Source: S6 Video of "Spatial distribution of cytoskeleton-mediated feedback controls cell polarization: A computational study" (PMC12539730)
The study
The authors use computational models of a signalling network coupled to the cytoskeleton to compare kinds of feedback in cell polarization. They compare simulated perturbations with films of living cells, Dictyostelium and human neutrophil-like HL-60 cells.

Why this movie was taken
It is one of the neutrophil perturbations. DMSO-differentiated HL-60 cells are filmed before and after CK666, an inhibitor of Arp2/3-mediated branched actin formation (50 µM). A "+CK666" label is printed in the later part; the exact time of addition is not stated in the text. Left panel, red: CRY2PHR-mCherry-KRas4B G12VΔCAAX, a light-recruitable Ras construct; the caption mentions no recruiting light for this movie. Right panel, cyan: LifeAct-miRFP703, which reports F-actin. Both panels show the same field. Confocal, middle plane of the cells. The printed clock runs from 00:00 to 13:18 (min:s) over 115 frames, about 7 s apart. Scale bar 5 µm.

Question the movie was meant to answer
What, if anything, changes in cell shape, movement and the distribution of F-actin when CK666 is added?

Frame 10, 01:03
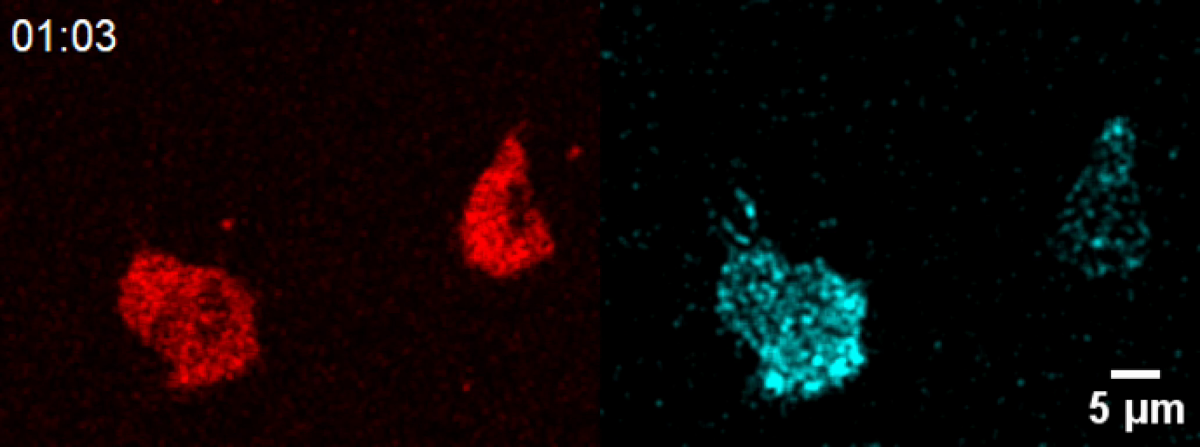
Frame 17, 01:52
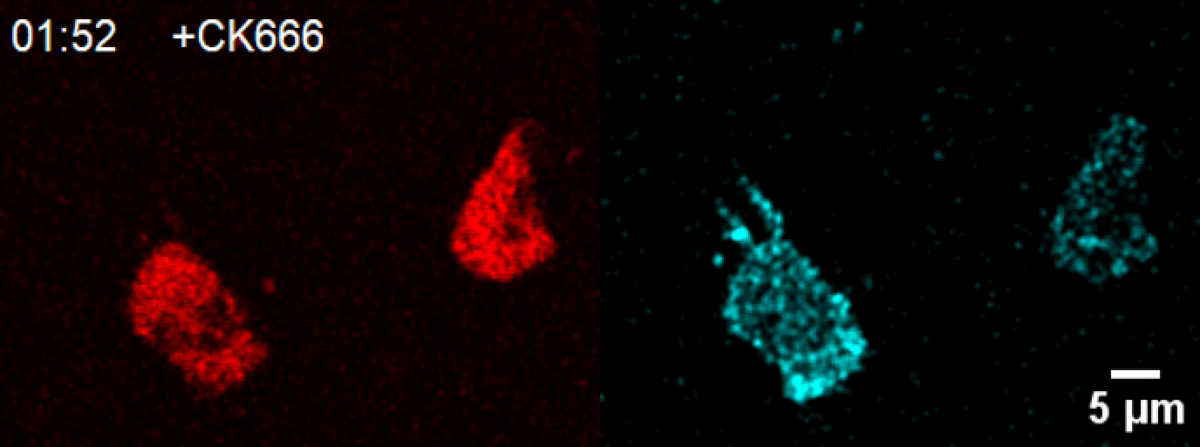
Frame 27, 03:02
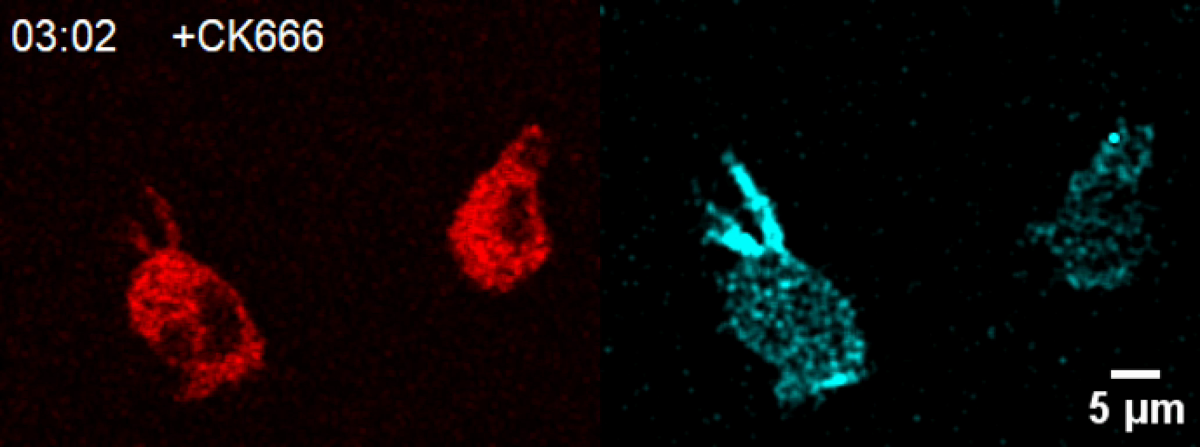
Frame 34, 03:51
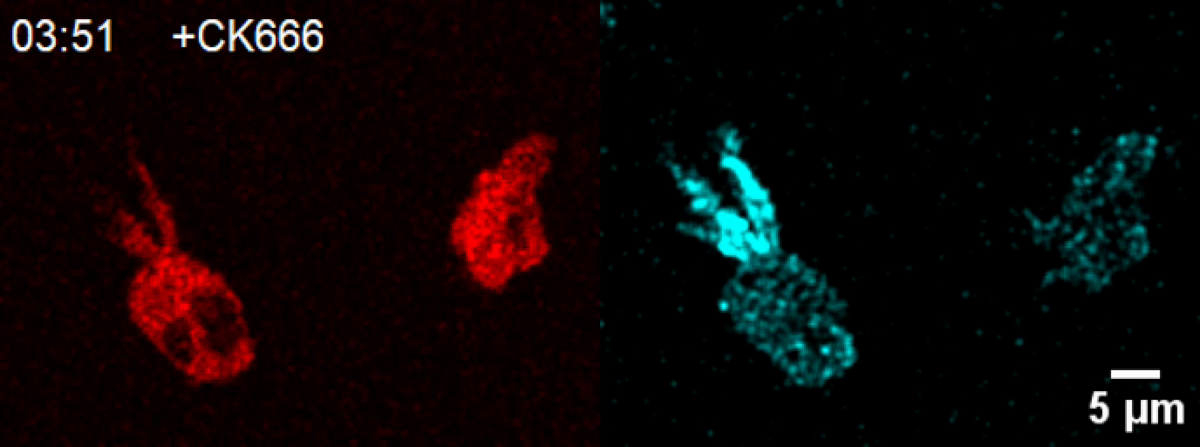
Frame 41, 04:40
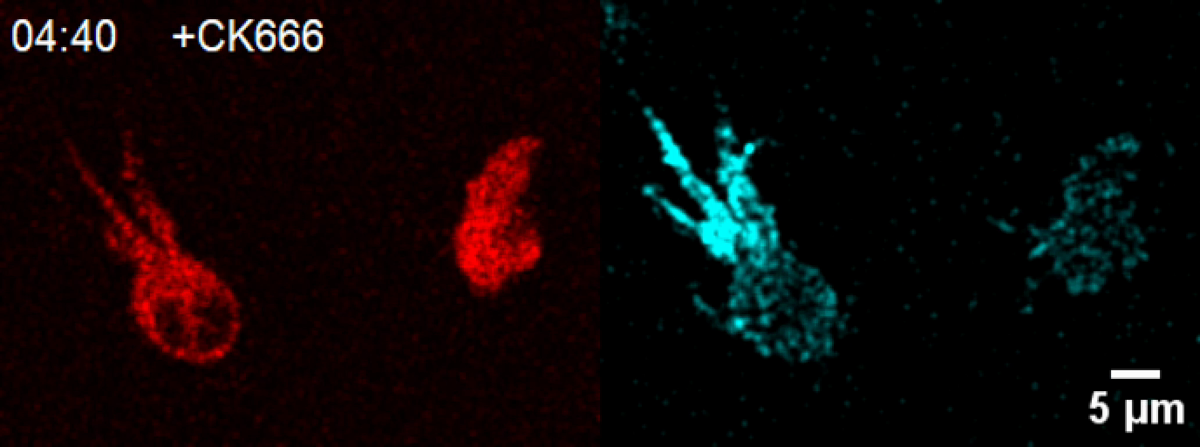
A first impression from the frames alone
F-actin moves from front to rear in sequence, with a transient overshoot at the rear. After the CK666 label the frontal LifeAct cap thins into patches. The strands at the former rear brighten, widen into a dense cluster (about 03:02-04:40) and then lose much of that actin by 05:15. The body barely moves, and the Ras construct extends into the growing processes, so this is not simply a tail left behind by a crawling cell. Branched and unbranched networks are known to compete for a shared actin pool in other systems. It is a guess that actin released from the front transiently feeds formin or Ena/VASP assembly at an existing rear site. The later fall suggests a transient redistribution rather than a new steady state. Myosin-driven bundling or retention of actin at the rear is an alternative.

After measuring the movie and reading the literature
Actin fades at front, then swells behind
In one of two neutrophil-like cells given a drug against branched actin, the actin-rich front faded while finger-like processes at the old rear filled with actin and later shrank; the paper already describes the front-to-rear change, and an untreated cell did something similar.

What is seen, in one of two treated cells, is opposite trends at the two ends. Between 01:03 and 04:54 the former front loses about 90% of its LifeAct in fixed regions, while the rear processes gain about ten-fold and then lose about three quarters by roughly 06:00. The front also dims when the region follows the cell, so retraction alone does not explain it. The rear gain is mostly growth in area, with a two-fold rise in brightness. The tips extend by about 6 um while the body stays put.

Several tests went against the reader's account. The order of events is not robust: the rear lags or leads the front by -3 to +8 frames depending on the region, and frame-to-frame changes are not coupled. The cap was breaking up before the label. Frames 9 and 10 do not join, and nuclear contrast shows a focus or height change until about frame 27. The total in-plane signal is only roughly conserved.

The control that could be run is unfavourable. In an untreated cell of S7, the front third falls five-fold while rear processes brighten about seven-fold, all before the Latrunculin label. In S4 a rear tail grows before light. The smaller CK666-treated cell shows no transfer. So neither front loss nor rear gain is specific to CK666 on this evidence.

The 'overshoot' ends with both reporters falling together: rear LifeAct by 75%, rear red by 89%. Loss of the rear signal alone predicts the remaining LifeAct total (868 predicted, 874 observed). The processes narrow, retract, detach or leave the plane; mean brightness of what remains also falls by 35%, so some disassembly is possible.

The paper states that the leading edge collapsed, that the rear enlarged and intensified, and that excess monomer accumulated there. Fig 7C shows the broad cluster and the later thin strands, without comment on the decline. Text and film disagree on when drug was given. Competition for actin after CK-666 is reviewed in PMC4961066. What is left as new is an unremarked decline in one cell, in one plane. Cause and mechanism remain untested: volumetric stacks, vehicle controls, more cells and formin or myosin inhibition would be needed.

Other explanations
(1) Spontaneous loss of the front and tail growth, not drug-specific, about 25%. For: cap decline before the label; the untreated S7 cell (1 of 1 measured) shows front loss with rear gain; S4 tail share 2% -> 18% over frames 21-45 before light (segmentation unreliable later). Against: no front returns in S6 for the remaining 8 min. (2) Focus or height change, about 20% as the main cause and likely contributing. For: nuclear contrast change up to frame 27, splice at frames 9-10, joint fall of red and LifeAct, one plane. Against: contrast stable at about 0.2 and mid-body LifeAct steady (334-346) over frames 41-54; tips lengthen sideways. (3) Myosin-driven squeezing or bundling: compatible with all of the above; red entry into the rear supports volume transfer, LifeAct/red there (3.5-5.7, frames 25-50) above mid-body (0.5-0.6) suggests enrichment, though thin processes have high surface to volume. No myosin probe. (4) Bleaching or display scaling, under 5%: mid-body and smaller-cell LifeAct stay flat during the fall; red does bleach or decline in the smaller cell (about 8% from frames 41-46 to 47-54).

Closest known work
Nearest: PMC12539730 (source, opened): same cell, front collapse, rear intensification and monomer explanation; left as new is only the timing and the later decline, in 1 cell. PMC4961066 (opened, passages): review of competition for G-actin; CK-666 turns fission-yeast patches into cables and Dictyostelium ruffles into filopods; same principle, no neutrophil front-to-rear timing. PMC7882613 (opened, passages): induced Arp2/3 loss raises FMNL formins and filopodia; genetic, slow, fibroblasts. PMC11378572 (abstract only): Arp2/3-formin competition in mast-cell actin waves. PMC10888828: not in the open collection, not checked.

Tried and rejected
The 28 s front-to-rear lag: dropped, sign changes with region choice. Moving body mask for the rear: neck absorbed into the body at frames 33-46, so fixed regions were used. Rear LifeAct/red before frame 20: red near zero. Tip positions noisy before frame 24 and after 55. S4 tail segmentation fails after about frame 49. Fixed S7 regions unusable because the cell moves; replaced by a body-following measure, which itself misses the body at frame 13. Late rear recovery mixed with a third cell's strands.

